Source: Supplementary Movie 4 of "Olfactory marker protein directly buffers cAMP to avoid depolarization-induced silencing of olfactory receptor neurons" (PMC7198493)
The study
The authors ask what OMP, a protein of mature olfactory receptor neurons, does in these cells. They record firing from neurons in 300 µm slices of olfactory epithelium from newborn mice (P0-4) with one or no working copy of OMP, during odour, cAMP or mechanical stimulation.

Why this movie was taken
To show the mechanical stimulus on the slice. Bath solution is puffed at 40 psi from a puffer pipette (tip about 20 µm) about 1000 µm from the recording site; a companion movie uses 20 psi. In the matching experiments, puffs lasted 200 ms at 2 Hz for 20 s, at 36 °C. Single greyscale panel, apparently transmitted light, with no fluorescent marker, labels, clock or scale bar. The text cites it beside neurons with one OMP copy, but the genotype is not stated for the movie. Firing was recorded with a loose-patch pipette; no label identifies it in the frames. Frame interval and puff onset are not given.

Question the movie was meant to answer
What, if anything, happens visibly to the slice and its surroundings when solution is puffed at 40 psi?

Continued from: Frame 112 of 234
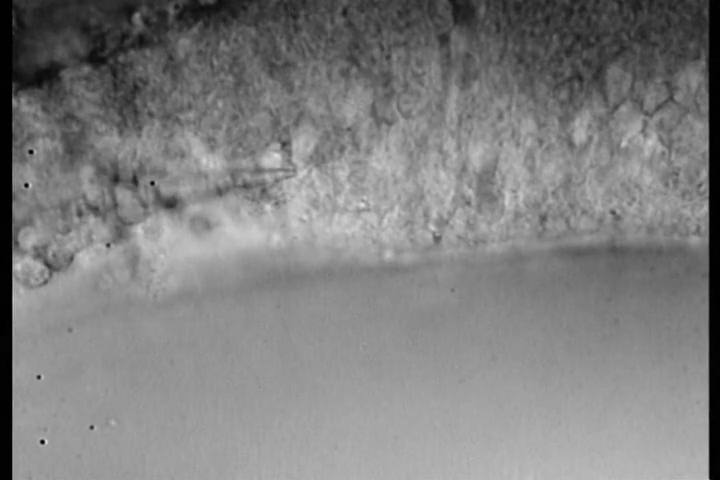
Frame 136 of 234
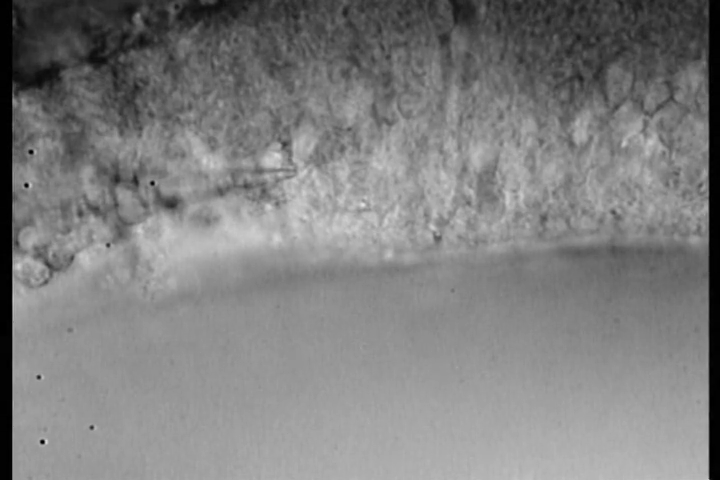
The epithelium stays free of jolts from frame 113 to frame 136 and continues a very slow return. Over this interval its cells, apical border and basal tissue move back together from the pipette-shaft side by about a fiftieth of a cell's width, with focus steady, while the pipette tip's surroundings show no widening gap. The tissue or its mount is therefore still relaxing after the six jolts, though far more slowly than during the pulses.

The rounded body beside the shaft changes more. Its disc flattens and becomes less distinct, and it slips toward the shaft and tissue by about a sixth of a cell's width, fastest at first and nearly stopped by frame 136. A weakly tethered cell or fragment that tilts or slips in depth as it is drawn back would look like this. Membrane breakdown in a damaged cell is a less supported alternative. The small bath particle is last discernible at about frame 117, probably carried out of focus or out of view.

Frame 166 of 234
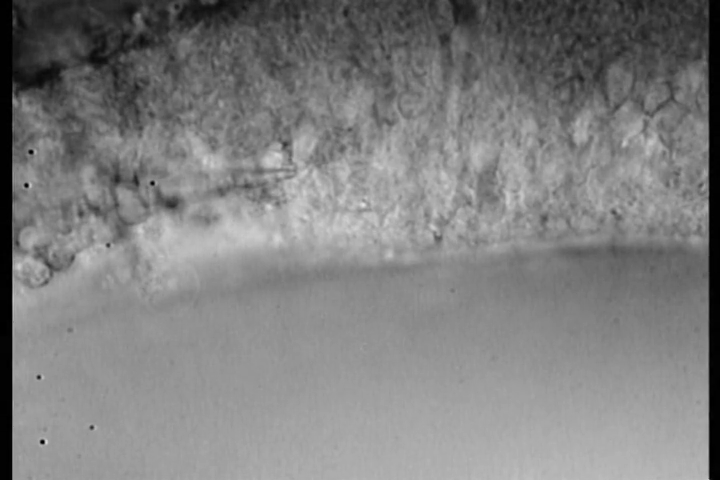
The epithelium receives no further jolt through frame 166, 81 frames after the sixth, or nearly 3 s if the puffs came at 2 Hz. Cells around the pipette tip, the apical border and the deeper basal tissue keep focus and creep back from the pipette-shaft side by only a few hundredths of a cell's width, still about an eighth short of their starting place. The lack of a widening gap suggests that cell contacts hold, while the slice or its mount is still slowly relaxing.

The rounded body beside the shaft stays in place after about frame 145, so its slow slipping has ended or become too slow to see. It has not gone back to the shaft. A faint ring at the loosened apical edge is slightly clearer by frame 166, probably an out-of-focus cell or fragment shifting in depth. Near stillness says nothing about whether the neurons' cAMP signalling or firing has returned to baseline.

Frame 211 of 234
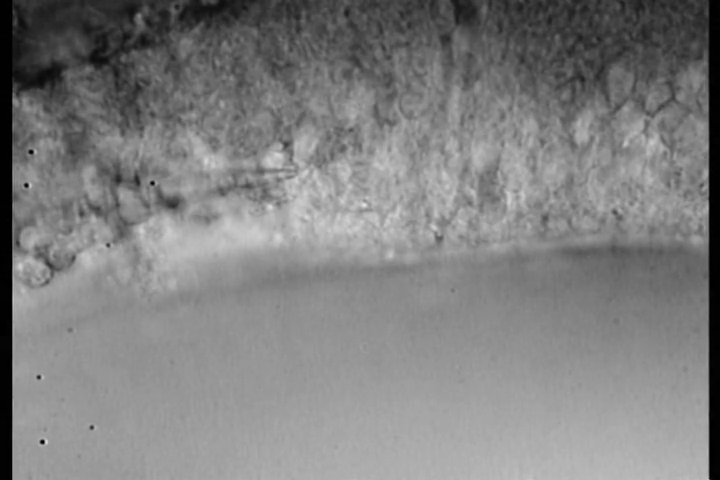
The epithelium remains free of jolts through frame 211, 126 frames after the sixth, or a little over 4 s if the puffs came at 2 Hz. It is not at mechanical rest: cells beside the pipette tip, the apical border and the deeper basal tissue shift together back from the pipette-shaft side, and the shift is about twice as fast as in the previous interval. Simple relaxation should keep slowing, so a slow drift of the slice or its mount, or weak bath flow, probably contributes. No late tearing or cell swelling appears that would suggest delayed injury.

The rounded body beside the shaft barely moves. The faint ring at the loosened apical edge dims but can still be made out, so that probable cell or fragment has shifted only slightly in depth.

A mechanically quiet tissue need not be electrically quiet: ciliary signalling and spontaneous firing could continue unseen.

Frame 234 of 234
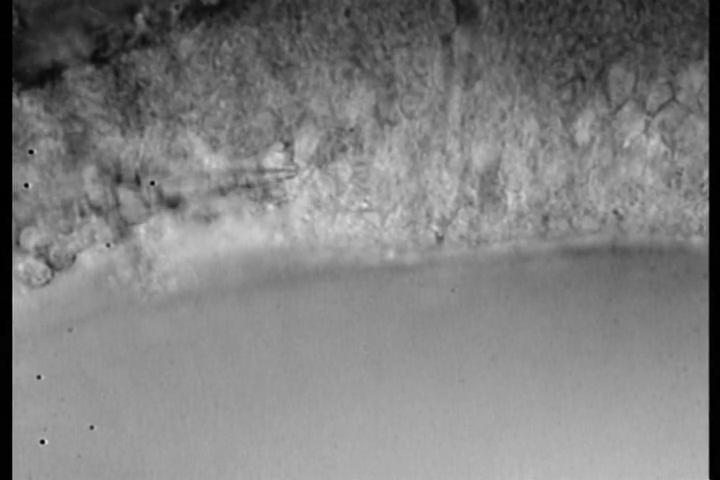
The epithelium ends the movie undisturbed but still drifting slowly back from the pipette-shaft side, 149 frames after the sixth jolt, or about 5 s if the puffs came at 2 Hz. No further jolt has occurred, so the regular train stopped after six. Cells at the loosened shaft-side end have nearly regained their original place and focus, and the far end of the sheet is within a tenth of a cell's width. Around the pipette tip the match is poorer: cells there end in a slightly different arrangement or depth, most clearly on its basal side. The rounded body remains beside the shaft in the bath, away from the edge.

At 40 psi, then, each puff briefly throws the whole sheet aside and out of focus, and it recoils within about three frames, then relaxes slowly, leaving small offsets and no visible tear. Somata, dendrites and probably cilia are all strained, so a firing change could not be pinned on ciliary pressure-sensing alone, and relative movement at the fixed pipette could disturb a loose-patch recording. The movie cannot show firing, cAMP or any effect of OMP.

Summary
Receptor neurons, supporting cells and basal progenitors form one sheet, held together by junctions and probably anchored by lamina propria. In other work, odorants and pressure can both raise ciliary cAMP, opening channels that drive firing. Here the loading is mechanical. After a still baseline, puffs displace the whole sheet at frames 10, 25, 40, 55, 70 and 85, exactly 15 frames apart, or 30 frames per second if delivered at 2 Hz. Each time the sheet leaves focus within one frame and mostly recoils within about three, roughly 0.1 s. No later jolt occurs in any frame.

The sheet does not return fully between puffs. After each recoil it lies toward the pipette-shaft side and creeps back, fast until about seven frames after onset and then slowly. The offset two frames after onset grows from about a quarter of a cell's width after the first puff to two-fifths after the sixth, and the offset just before the next puff grows too. After the last puff the sheet drifts back through frame 234. Its shaft-side end nearly regains its starting appearance, but cells around the pipette tip do not. Firing and signalling remain unseen.

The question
The movie answers clearly for gross movement. At 40 psi, each puff throws the slice aside and out of focus while the pipette stays fixed; compare frames 1 and 40. The cells, apical border and deeper tissue move together, the blurred border appearing two to three cell widths basal, then return without visible tearing (frames 75 and 234). The companion 20 psi movie shows the same slice view taking six jolts at the same spacing, but there outlines stay partly visible, the border moves about half as far, and the tissue returns to its place within about six frames with no lasting offset. The disturbance therefore grows with pressure, and six puffs appear to be the planned train in both movies. Loosened material at the edge is disturbed longer at 40 psi, and faint bodies drift through the bath around frames 90–117. At peak displacement no recognisable cell sits at the tip, so a loose patch may be disturbed, though contact cannot be judged. The movie answers nothing about ciliary bending, firing or OMP, and shows only six puffs of a possible forty.

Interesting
First, residual displacement accumulates over the six puffs, with a fast recoil and then a slow return. This suggests viscoelastic tissue or a slowly yielding slice mount. The return speeds up again late, after about frame 170, which pure relaxation would not do, so drift of the slice or residual flow probably contributes. I am confident of the offsets, less of their cause. Tracking cells in three dimensions with beads on the mount would separate these.

Second, a weakly held, probably cell-sized body first shows against the pipette shaft after puff one and is moved outward over later puffs, by more than its own width in all. It is outermost near frames 74 and 92, then returns partway toward tissue until about frame 145. Nothing of this kind appears at 20 psi. A tether is likely, though depth changes could mimic part of this. A membrane dye and viability dye would show its attachments and condition.

Third, the large displacement lasts about 0.1 s, shorter than a nominal 200 ms puff, whereas the fast part of the relaxation ends after about 0.23 s. The jolt may mark the start of flow and the slower part its end; confidence is low without a clock or tracer. High-speed imaging with tracer beads and simultaneous calcium imaging could relate flow, strain and neuronal response.

